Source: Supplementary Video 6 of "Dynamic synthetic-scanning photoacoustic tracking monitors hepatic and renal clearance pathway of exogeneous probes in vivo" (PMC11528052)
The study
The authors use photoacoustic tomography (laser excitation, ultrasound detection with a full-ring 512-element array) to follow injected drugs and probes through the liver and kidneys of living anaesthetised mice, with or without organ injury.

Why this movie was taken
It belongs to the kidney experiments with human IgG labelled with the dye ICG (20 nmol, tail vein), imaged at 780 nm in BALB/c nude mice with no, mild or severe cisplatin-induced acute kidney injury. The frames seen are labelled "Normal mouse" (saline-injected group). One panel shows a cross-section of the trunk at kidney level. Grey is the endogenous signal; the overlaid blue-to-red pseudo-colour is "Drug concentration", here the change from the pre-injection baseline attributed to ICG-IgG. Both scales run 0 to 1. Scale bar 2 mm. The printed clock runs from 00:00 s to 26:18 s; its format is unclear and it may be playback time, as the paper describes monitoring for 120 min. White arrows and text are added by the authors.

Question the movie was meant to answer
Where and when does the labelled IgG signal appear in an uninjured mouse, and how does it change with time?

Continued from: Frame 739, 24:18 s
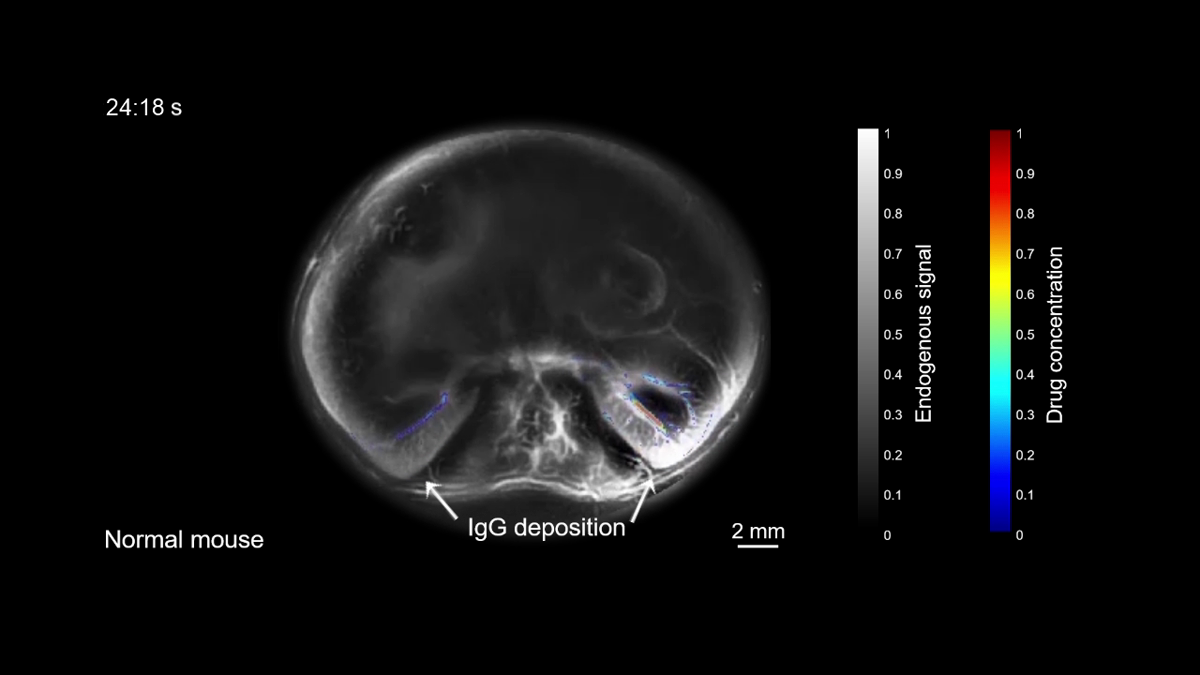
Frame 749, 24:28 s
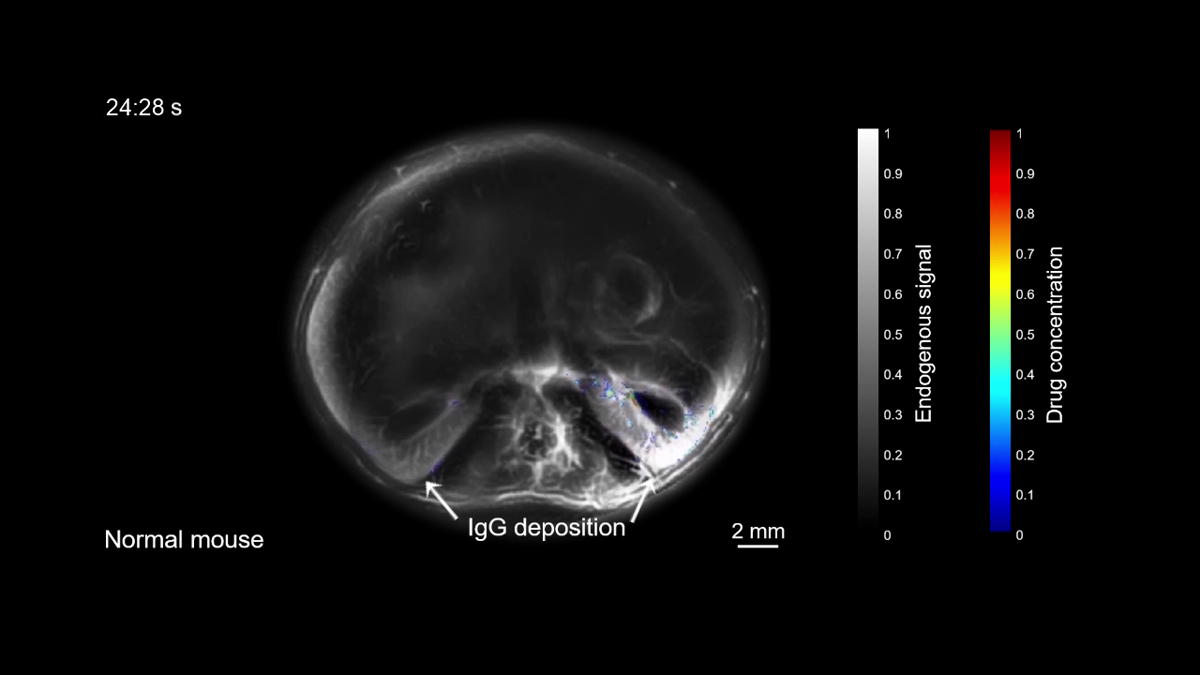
The kidneys have not cleared or moved label here; the trunk has shifted again, so the ICG-IgG overlay samples different tissue. The pattern holds through 24:20, then by 24:24 the gut loop, vertebral vessels and both renal outlines change together, and the paired border lines disappear.

The brighter kidney's medial cluster reappears in this plane, as it did at 21:06. That recurrence supports label held in parenchyma or in blood near the hilum, without excluding a repeated subtraction error. Specks also extend from it toward the still mostly uncoloured great vessels, which makes renal vessels at the hilum a reasonable alternative to tubular retention. Signal at the pocket's medial tip climbs from low-to-mid to mid-to-high by 24:28, but it hugs the margin and may be an edge effect; the centre stays dark, so labelled urine remains undemonstrated.

The dimmer kidney keeps only a faint inner patch and an outer-edge line that weakens by 24:28, which is poor evidence of lasting cortical deposition.

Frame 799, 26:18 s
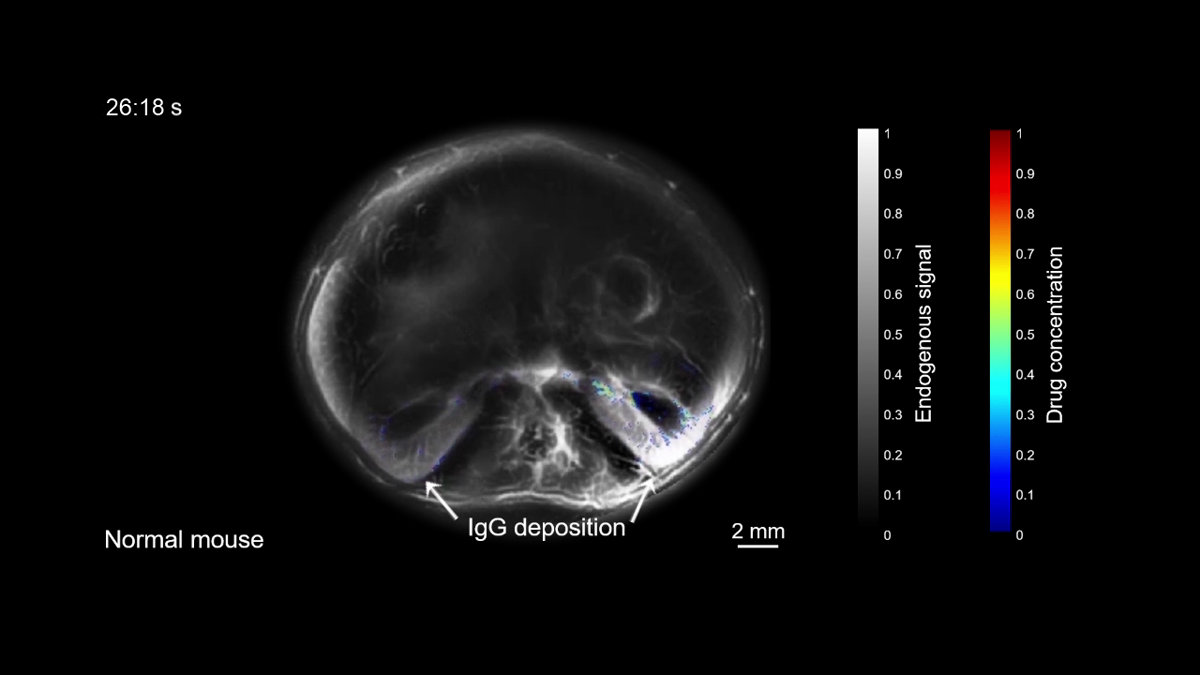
The kidneys end the movie with patchy ICG-IgG, or freed dye, held at fixed parenchymal sites, without a convincing net gain. With the anatomy nearly steady, specks appear along the dimmer kidney's cortical striations by 25:06 and flare to low-to-mid values at 25:24 to 25:26, 26:00 to 26:02 and 26:12 to 26:16, dropping back between and fading to traces by 26:18. The brighter kidney's medial cluster behaves differently: it rises to mid-to-high values by about 25:18 and keeps them through 26:14 before easing, while low patches between it and the midline persist. The two kidneys therefore do not simply rise and fall together. Flares in the dimmer cortex suggest a signal crossing the display threshold, whereas the steadier cluster could be labelled blood in hilar vessels or label retained in nearby tubules. The dimmer kidney's specks do recur along the same striations, so some cortical label there, in small radial vessels or tubules, is plausible.

In the brighter kidney's pocket, lowest-value overlay covers more than a third of the interior at 26:10 and about a quarter at 26:18. Similar cover came and went earlier, so it is not a new arrival. Label entering urine is possible, but values near zero in such a dark space could be baseline error, so filtration remains undemonstrated.

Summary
Kidneys receive a large share of cardiac output, but an intact glomerular filter normally holds back most IgG, so labelled antibody should arrive in blood and stay largely in plasma. No ICG-IgG is displayed until 02:28, when one image shows label beside the midline vessels and as specks through the brighter kidney, probably the first pass of the bolus. From 03:00 label lies in the great vessels ventral to the spine, while most renal parenchyma is bare. Low signal returns to the brighter kidney's parenchyma by 06:10, as great-vessel label shrinks. At 07:12 a band of label fills the dimmer kidney's outer cortex and the brighter kidney's medial cortex brightens; both hold through about 10:28, then fade, mostly by 13:10. The great-vessel streak is absent from 15:20. Later the kidneys keep patchy label at the medial and lateral ends of the brighter kidney's pocket and brief flares along cortical striations. Thirteen trunk excursions, the first at 01:12 and the last at 24:18, displace the kidneys by a few tenths of a millimetre. The bright lines they produce along the dark pockets lie where displacement alone would put them. The overlay follows the dye, which may have separated from IgG.

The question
The movie answers this partly. Label appears first in the midline vessels, with a brief renal wave (02:28), then accumulates in the renal cortex of both kidneys (07:12 to about 10:28), and falls substantially by 13:10, leaving sparse, fluctuating renal signal to 26:18. Great-vessel label falls too, including when images in the same trunk position are compared. This order supports arrival in blood followed by modest, partly transient renal accumulation in an uninjured mouse. A display threshold makes the late course uncertain, and images taken during excursions should be left out. The frames do not separate blood, glomeruli and tubule cells, or demonstrate labelled urine. The playback clock gives order, not physiological rates. In the paper's movie of one severely injured mouse, cortical label also appears after a brief renal wave, but it covers both kidneys broadly and much of it remains late in that movie; two single mice suggest, and cannot prove, that injury prolongs it.

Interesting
The dimmer kidney's cortical band rises and then largely fades (07:12 to 13:10). It lies within about 0.1 mm of its baseline position and is up to about 1 mm thick, so the rise is unlikely to be a subtraction error. Label may be temporarily held in glomeruli or proximal tubules, then lost or degraded. I am fairly sure of the rise, less of the mechanism. Timed kidney sections stained for human IgG, podocyte and tubule markers, alongside ICG fluorescence, would test it.

The cluster at the medial end of the brighter kidney's dark pocket persists at rest from about 19:06 and points toward the midline along the likely course of the renal vessels. It could mark labelled hilar blood or retention in inner parenchyma; confidence is low to moderate. Saline-injected controls, images gated for trunk movement and multiwavelength unmixing would help.

Lowest-value overlay covers up to about a third of that pocket's interior at 20:14 and again at 26:10, fading between. It could be label entering urine, perhaps freed dye or IgG fragments, but confidence is very low because baseline error fits too. Timed urine collection, with gel fluorescence and human-IgG ELISA, would show whether dye, fragments or intact antibody passes.

